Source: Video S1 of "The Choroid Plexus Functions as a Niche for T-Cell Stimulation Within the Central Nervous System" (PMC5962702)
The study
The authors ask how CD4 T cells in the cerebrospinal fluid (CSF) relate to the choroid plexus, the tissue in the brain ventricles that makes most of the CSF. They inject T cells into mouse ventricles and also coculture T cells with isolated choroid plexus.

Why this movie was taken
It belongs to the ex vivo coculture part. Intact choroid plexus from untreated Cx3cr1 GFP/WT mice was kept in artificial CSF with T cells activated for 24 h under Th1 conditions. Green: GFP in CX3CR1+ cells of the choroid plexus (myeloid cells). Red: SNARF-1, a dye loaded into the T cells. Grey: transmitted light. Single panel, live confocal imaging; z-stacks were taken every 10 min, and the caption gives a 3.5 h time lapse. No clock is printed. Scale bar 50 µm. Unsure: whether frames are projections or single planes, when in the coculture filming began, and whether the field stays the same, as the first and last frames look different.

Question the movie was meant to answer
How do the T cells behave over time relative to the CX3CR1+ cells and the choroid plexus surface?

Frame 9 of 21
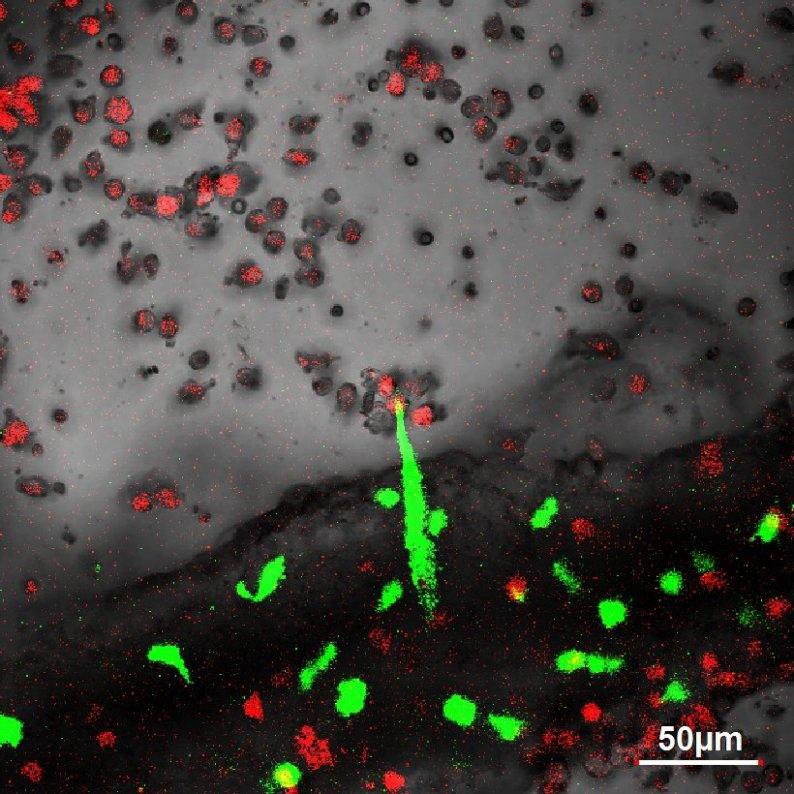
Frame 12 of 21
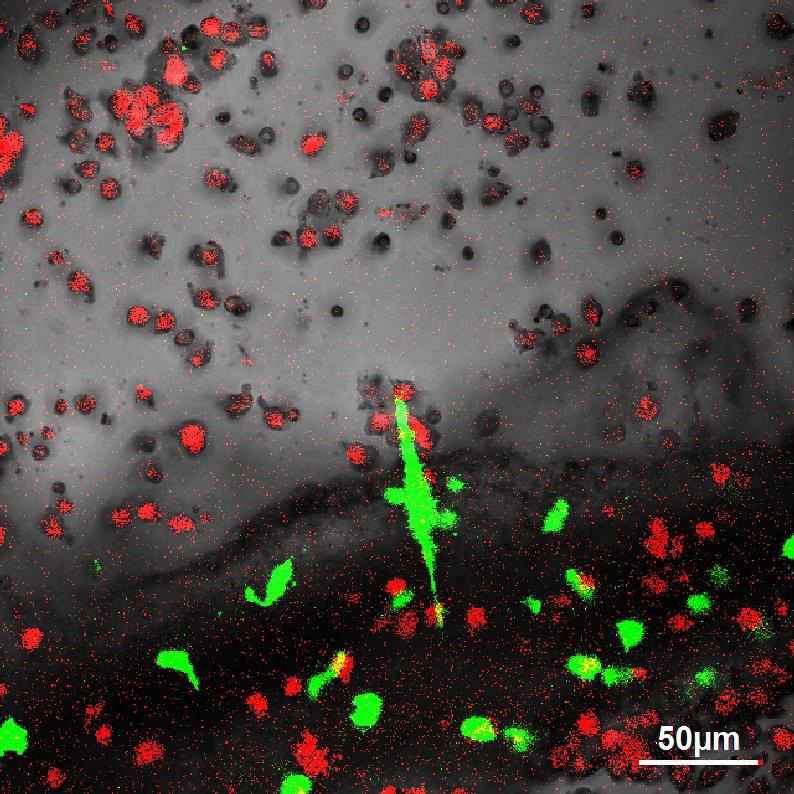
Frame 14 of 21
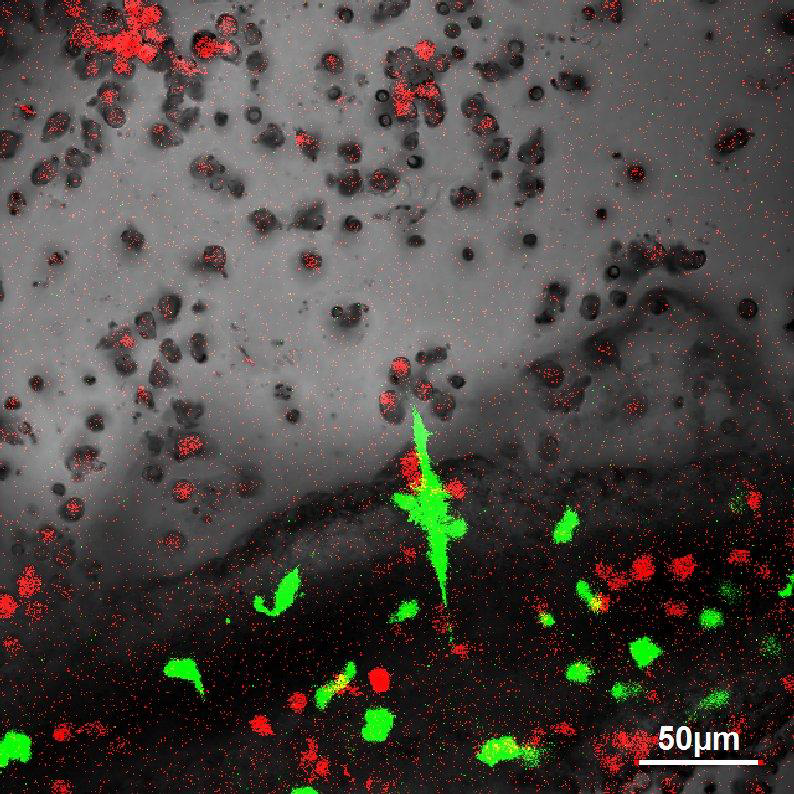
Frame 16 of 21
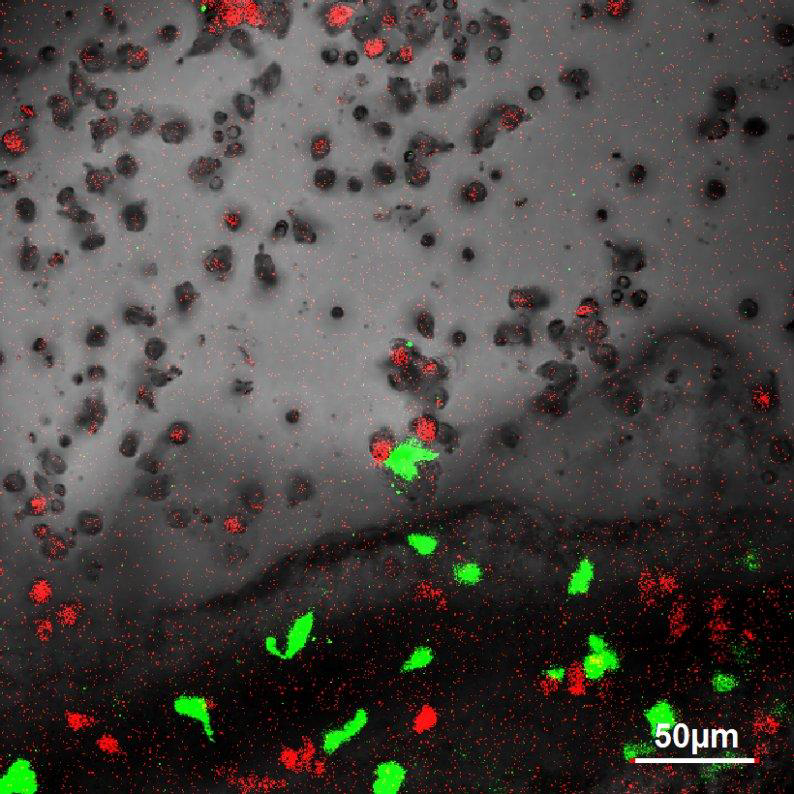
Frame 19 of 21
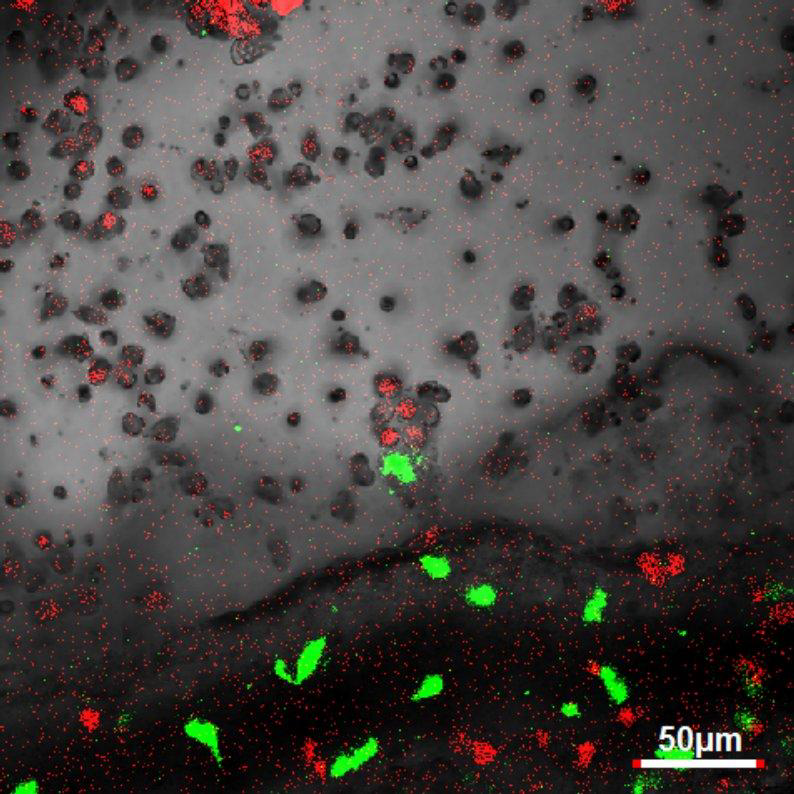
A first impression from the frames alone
A second myeloid cell seems to uncouple from the frond and hold its place relative to the dish. Seen: from frames 12-13 to 17 a round GFP+ body stays almost stationary in the field while neighbouring myeloid cells slide past by roughly 25-30 µm. It therefore appears to leave one neighbour and join another, and it is gone at frame 18. The notes read the pieces as a lag and then a move against the slide; one explanation covers both: it stopped moving with the tissue. Inference: it may be a surface (epiplexus-like) macrophage on the dish-facing side that became anchored outside the frond, like the large body. Its earlier SNARF-1 core would then fit contact on the fluid side. Its identity through the cluster at frame 16 is uncertain.

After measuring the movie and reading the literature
One immune cell stops moving with its tissue
In a piece of mouse choroid plexus that slides across the dish, one macrophage-like cell that had been touching a T cell stops moving with the tissue, stays within about 10 µm of its place for about 40 minutes while its neighbours move nearly 40 µm, and then vanishes from view.

What cannot be tested comes first: the movie has no depth information, no surface marker and no explant without T cells. Where this cell sits, what holds it, and whether T cells matter remain inference.

The frond of choroid plexus slides down the field, carrying most CX3CR1+ cells with it. One round GFP+ cell, which earlier carried a SNARF-1 core, stops travelling with the rest. Fixed marks show that the microscope field does not jump, even at frames 15-16 where tissue shifts by 20 µm. After an affine fit to the other myeloid cells, this body moves with them from frame 12 to 13, then departs: 13.1 µm by frame 15 and 35.3 µm by frame 17, against at most 3.2 and 6.0 µm for the others. It is the only one of 10 GFP+ cells tested over frames 12-15 to do so. A translation-only correction gives the same answer (32.4 against 8.9 µm from frame 13 to 17).

It does not hold its place strictly. It barely moves in the dish at frames 13-15, but shifts about 11 µm against the slide at 15-16 and about 7.5 µm at 16-17, where contact with another cell makes its centre less certain. It may also have slipped before frame 12, although that measurement is ambiguous. The apparent joining of a second neighbour is a meeting: the elongated cell lies where tissue motion predicts and has about its own size afterwards. The extra green is about one round body with a red core, so identity is probable, not proven. At frame 18 the body is absent from both expected places.

Passive retention outside the frond, with some movement of its own, fits best. The slip is small when tissue is still and largest in the one big jump, which crawling would have to match by chance. The large, visibly exposed surface cell also stays behind (residual 15.8 µm against 2.5, frames 16-21). Against this, a cell at the contact line of a rolling frond would also look stationary, most GFP+ cells in naive choroid plexus are stromal, and T cells over the frond show no clear dish-fixed layer.

The paper uses this movie for long T-cell contacts. Its Fig S7d appears to point arrows at or beside this body, but the passages read and the figures opened (5, 6, S7) do not describe its decoupling or loss. Surface and free-floating ventricular macrophages are known (PMC7758622). What is left is one live example, modest in interest and probably driven by explant sliding. The original z-stacks would settle it.

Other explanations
1. Active crawling in or on the frond (about 25%). For: own dish steps of about 11 and 7.5 µm, possible earlier slip at 5->8. Against: it would need about 27 µm relative to tissue in the one interval when the tissue jumped, nearly opposite to the slide, yet about 1 µm when tissue barely moved (12->13), and dish steps near 0-1 µm at 13->15.
2. Frond rolling, with a still-attached cell at the contact line appearing stationary (about 12%). For: focus and edge change, no depth data. Against: other cells fit one planar motion to a few µm, no intermediate movers. Not excluded.
3. A different cell at frames 16-17 (about 10%). Frames 13-15 alone still give 14.0 µm against 1.0, so only the later part would fall.
4. Stage jump, drift or splice (under 2%). Against: static marks; Fig S7d panels match frames 1, 3, 7, 11, 15, 16 at exactly 10 min spacing.
5. Fusion with or engulfment by the elongated cell (small). Its area does not rise after frame 17.

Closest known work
PMC7758622 (opened, passages), the nearest: epiplexus macrophages on the ventricle-facing surface, free-floating intraventricular macrophages, and intracerebroventricular macrophages crossing ventricular walls in embryonic slices. Same cell class and loose-surface niche; the passages read do not follow an adult surface cell leaving a sliding frond, which is all that is left as new, in one cell.
PMC11036653 (opened, passages): CX3CR1-GFP choroid plexus, round and stellate cells, mostly stromal with only sporadic apical cells in naive mice; fixed tissue, no motion. That most GFP+ cells are stromal weakens the prior for a surface position.
PMC7214744 (opened, passages): live imaging of added dendritic cells and neutrophils on explants; not residents, no uncoupling.
PMC5962702 (source, opened): same movie, reports T-cell contact, not decoupling.
A live two-photon paper on choroid plexus immune surveillance, recalled from memory, was not found in this index; a lead only.

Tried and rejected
Phase correlation of transmitted light failed on a library argument, replaced by template matching; its medians are contaminated by moving T cells, so only repeated near-zero static marks were used. Automatic labels of the frame 16-17 cluster were not trusted; an inscribed circle was used, with several pixels of uncertainty. Residuals before frame 12 were judged ambiguous because outlines merge and other cells deviate as much (T 11.6 µm at 8->12). Red T cells as a test for a dish-fixed layer were inconclusive. Strict anchoring was rejected.

